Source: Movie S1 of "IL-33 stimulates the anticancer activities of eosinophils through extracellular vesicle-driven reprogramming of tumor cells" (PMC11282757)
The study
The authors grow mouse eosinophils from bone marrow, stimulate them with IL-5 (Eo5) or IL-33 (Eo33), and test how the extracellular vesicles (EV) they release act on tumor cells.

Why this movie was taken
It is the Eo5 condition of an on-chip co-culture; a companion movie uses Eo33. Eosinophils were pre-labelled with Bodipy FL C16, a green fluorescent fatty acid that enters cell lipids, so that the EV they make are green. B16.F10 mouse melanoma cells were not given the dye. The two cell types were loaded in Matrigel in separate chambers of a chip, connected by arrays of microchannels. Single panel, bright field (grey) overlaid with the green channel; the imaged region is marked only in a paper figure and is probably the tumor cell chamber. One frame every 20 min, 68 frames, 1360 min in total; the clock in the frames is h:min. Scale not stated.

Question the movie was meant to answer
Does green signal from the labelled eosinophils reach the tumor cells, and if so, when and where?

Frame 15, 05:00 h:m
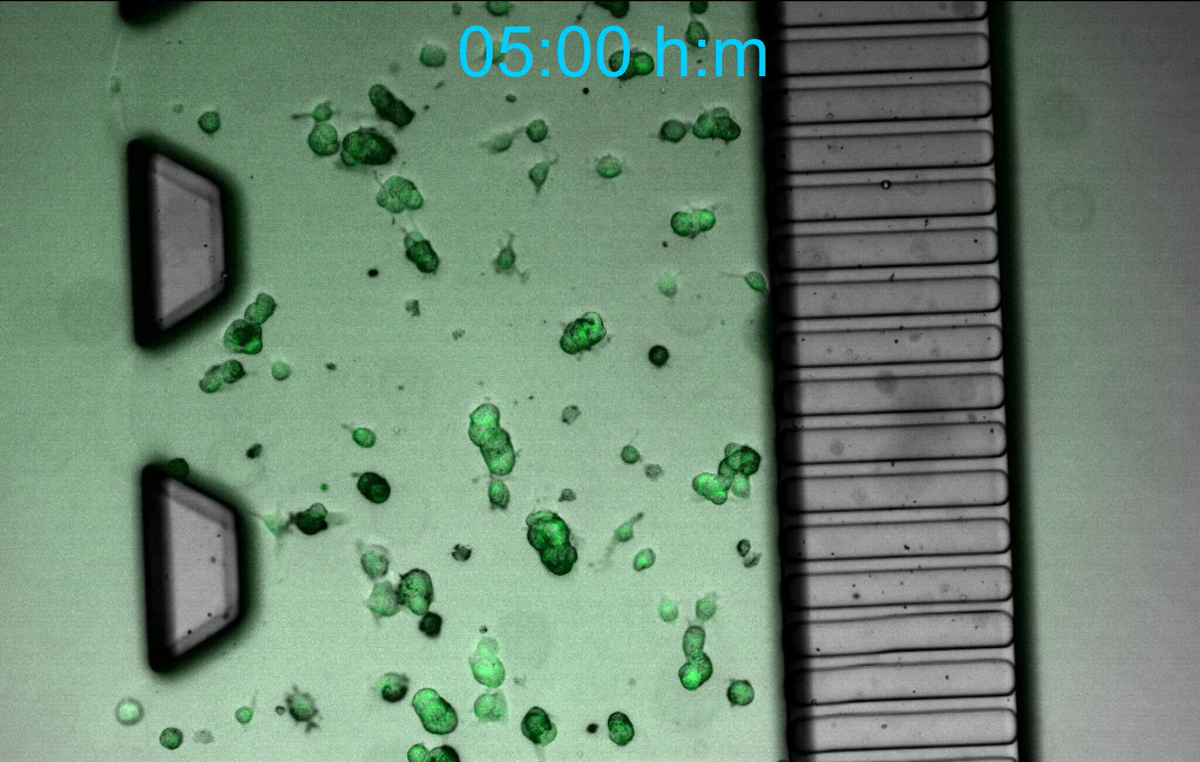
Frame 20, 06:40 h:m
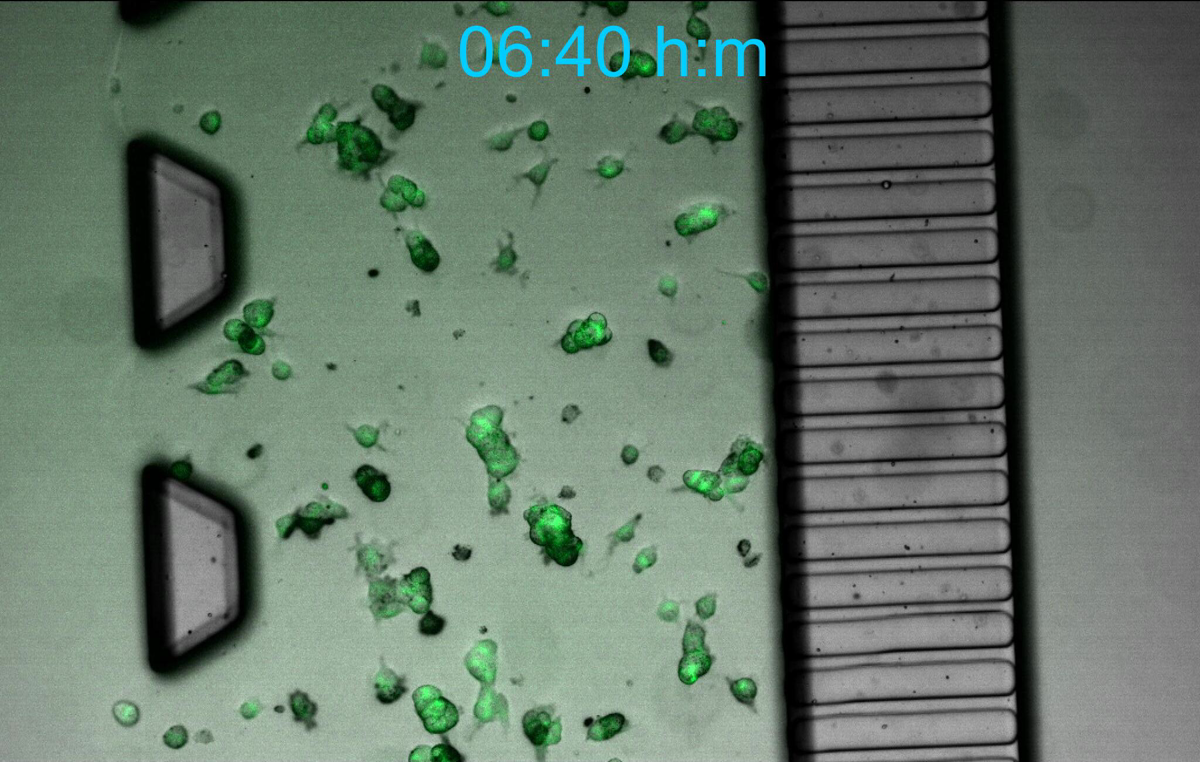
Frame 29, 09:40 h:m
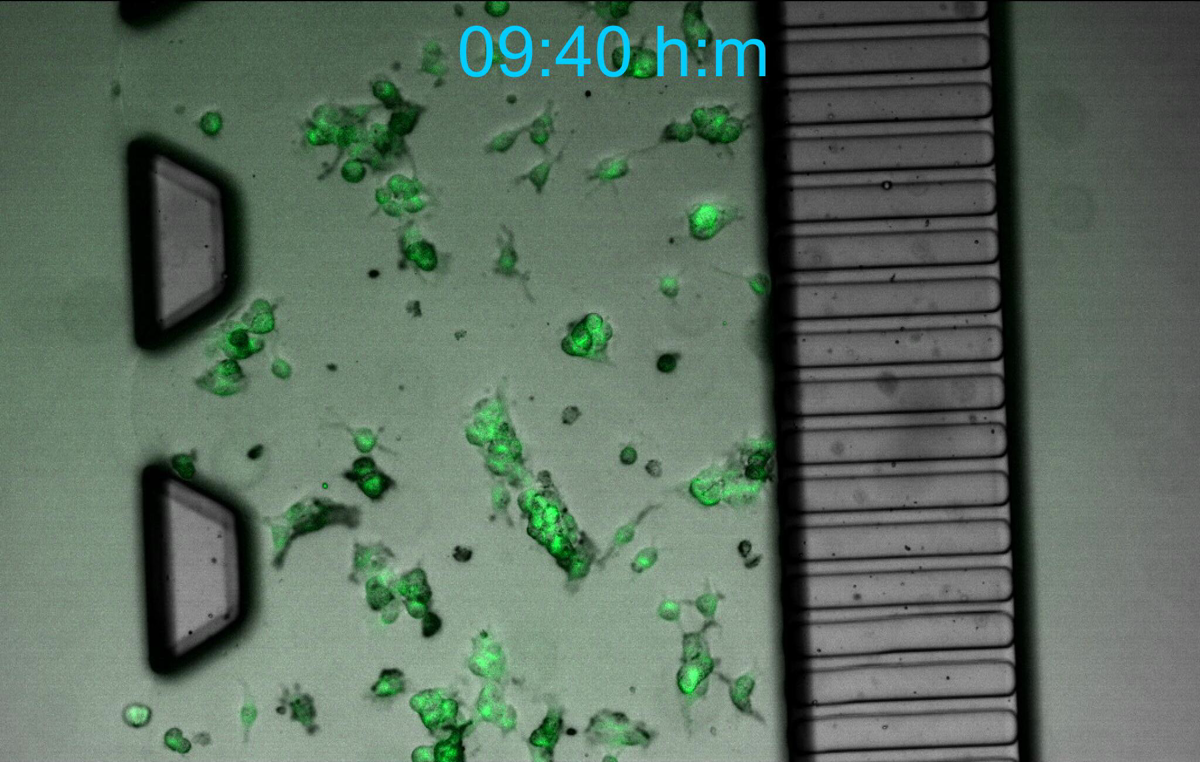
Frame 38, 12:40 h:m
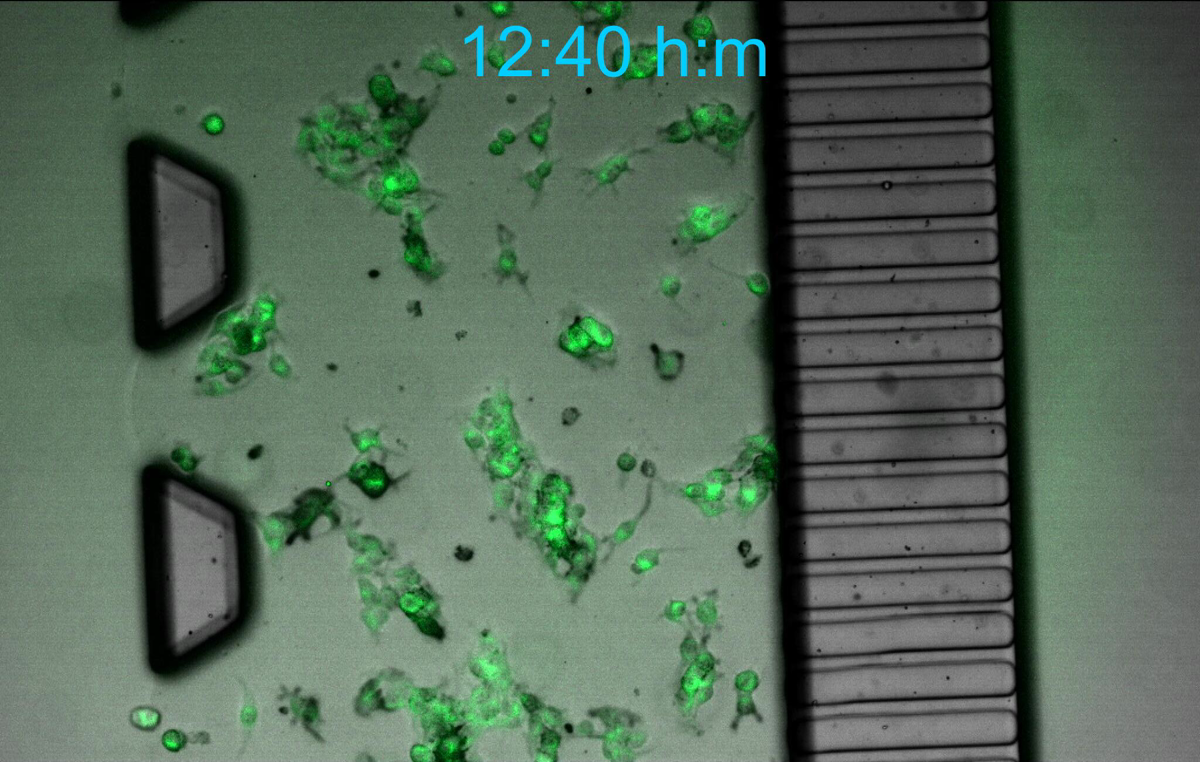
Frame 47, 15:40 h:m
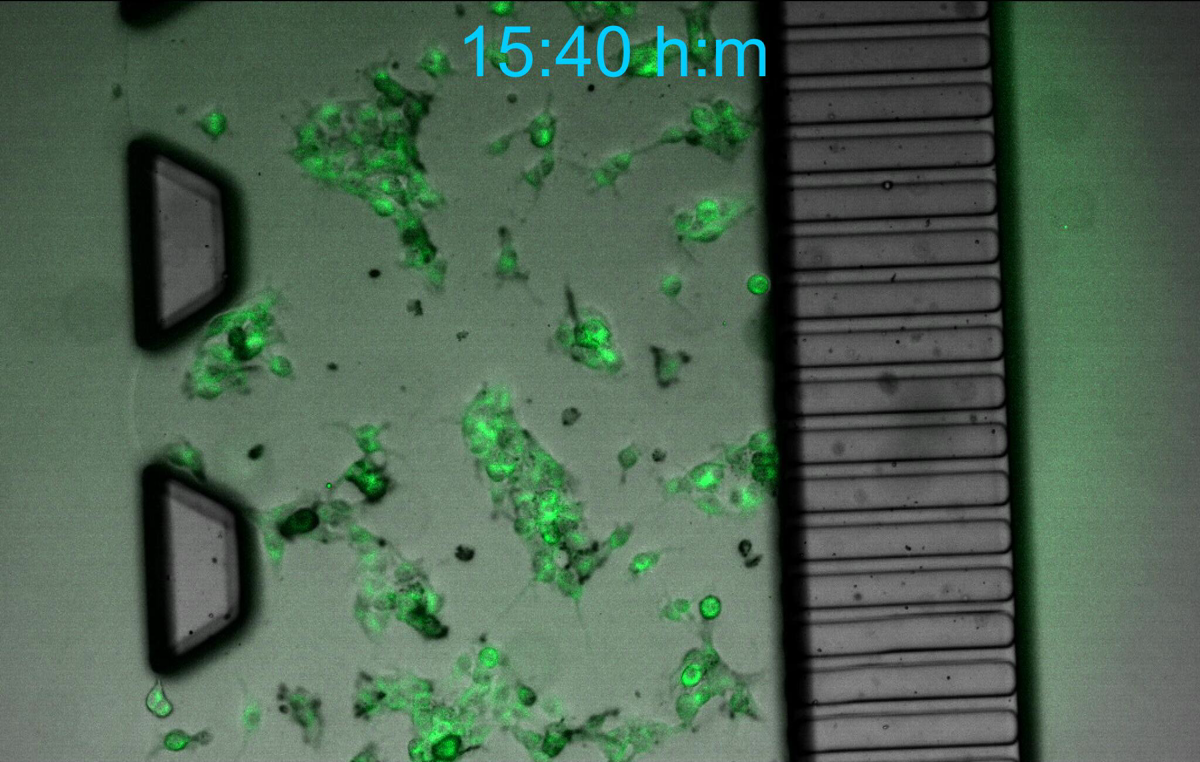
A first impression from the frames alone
A loose round body drifts outward as the label pulse arrives, then slowly returns. Frames: this body holds its place until about 02:40, then moves away from the chamber past the post line between about 03:20 and 06:00. It then creeps back and is attached to the post tip by 18:00. The outward phase matches the entry and clearing of Bodipy haze in the gel, while nearby gel-embedded debris stays nearly still. Inference: the body may be a passive tracer of fluid moving past the posts. Label would then have been carried by flow, not only by diffusion, so transfer timing would partly report chip hydraulics. The notes record its later spreading and attachment but not this excursion.

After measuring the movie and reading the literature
Gel edge bulges as label reaches tumor chamber
In one movie, the 'loose round body' is a live cell at the edge of the tumor gel, and the edge itself swells outward and slowly relaxes over the hours when green label arrives; whether that movement carried the label in is untested.

What could not be tested comes first. There are no beads, dextran or reservoir levels, and the Eo5 chip was filmed once. The cause of the motion, and whether it carried label, remain inference. The Eo33 movie speaks against a general link: label enters there without the motion.

In this chip, melanoma cells sit in Matrigel between posts (left) and microchannels (right), with a medium channel outside the posts and a central channel beyond the microchannels (Fig. 2B). The first reader saw a round body drift out past the posts and return.

That motion is real. The body rests until frame 6, leaves fastest at frames 9-12, is 45 px out at frame 18 and about two thirds back by frame 42, while the posts shift 2 px. It is a living cell. It takes up label, deforms, and from frame 44 throws a process to the post and hauls itself there, so the last part of the return is crawling.

The more telling result is that the boundary moves too. A line is displaced outward and back in 2 of 3 gaps by tracking, and by eye in the third, where tracking failed. In the top gap, tracked with no mask, all 6 bands move 16-23 px and their steps follow the body's at r = 0.74-0.91; none of 8 control bands in open medium does. In the middle gap the excursion is 48-50 px, but my control showed that the mask used there inflates its correlation. Embedded cells and debris shift outward by about 2 px near the posts and not at all beside the microchannels. The simplest reading is that the free edge of the gel bulged and relaxed, with the cell riding on it. The cell is a gauge of the edge, not a free tracer.

Did this bring the label? Haze enters as the edge starts to move, first at the lower microchannel side, and the central channel loses label during the outward phase. But edge speed and haze gain correlate only at 0.45-0.54, haze falls while the edge is still moving out, and there is one event. I put it at about even odds.

In Eo33 (0 of 1 repeats) the edge does not go out and back, and the outer lateral channel lights before the gel. The two chips thus seem to differ in the route of label, which weakens comparison of their timing.

The paper does not report edge motion or flow in the passages read. That small heads drive flow through gels is known (PMC7617951), as is dye transfer without vesicles (PMC5699187). This is one new instance of a known hazard. Beads and two sizes of dextran, with levelled and unlevelled reservoirs, would settle it.

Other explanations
1. Free passive tracer in flowing medium (the first reader's form): about 4%. The body stops, returns, and keeps the schedule of an edge several hundred px away.
2. Active crawling in frames 8-40: under 3% (round, synchronous with the edge). In frames 44-54 crawling is very likely: processes and pulling are visible, so the final attachment says nothing about fluid.
3. Stage or focus drift: about 1% (posts fixed to 2 px).
4. Real bulge, but unrelated to label entry (local swelling or loosening that coincides): about 40%. Eo33 keeps this open.
5. Label entry in Eo5 by diffusion alone: about 35%; overlaps with rival 4. By established diffusion constants a small or albumin-bound dye could cross in about an hour, a 100 nm vesicle would need several hours. So fast entry does not separate flow from non-vesicular dye.
6. Cell sits above the imaged plane in a bulge that is greatest at mid-height: compatible with the main explanation, untested. It would explain the blurred ring, the touching neighbour's 9 px shift, and a static line left near x = 132 (pinned contact line).

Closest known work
Nearest: PMC7617951 (opened, passages): collagen gel chip; states that height-driven pressure across gels is hard to hold constant and controls it at under 10 Pa. Same: small heads drive advection through a gel between fluid channels. Differs: deliberate flow; no vesicle transfer and no gel-edge excursion in the passages read.
PMC8998828 (opened, passages): vesicle exchange across Matrigel, treated as diffusion and calibrated with 70 and 250 nm liposomes; no edge motion in those passages.
PMC5699187 (opened, passages): lipophilic dye reaches cells without vesicles via proteins and lipoproteins; no chip.
PMC12048997 (opened, passages): IL-33 melanoma study with a Matrigel chip for migration; no flow check in those passages.
PMC10488205, PMC8076500 (openings only): flow affects exosome transport.
What is left as new: one instance where the gel edge in a vesicle-transfer movie records a transient displacement at the time of label entry. Ten or fewer searches; absence from print is not established.

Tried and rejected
Dark-ring segmentation merged the body with the touching cell. Edge trackers in checks locked onto a static line. Masked tracker: null runs show the mask alone yields r 0.68-0.94, so its r is not used as the main evidence. Unmasked tracker: works in the top gap, fails in the third gap and in one top-gap band crossed by a static feature (y 75-100). Median flow with the body included replaced by a check. Small-cell track near x = 245 too noisy. Eo33 embedded-object flow is dominated by cell motility after frame 20. Haze is display-scaled 8-bit green excess: only timing and sign used.

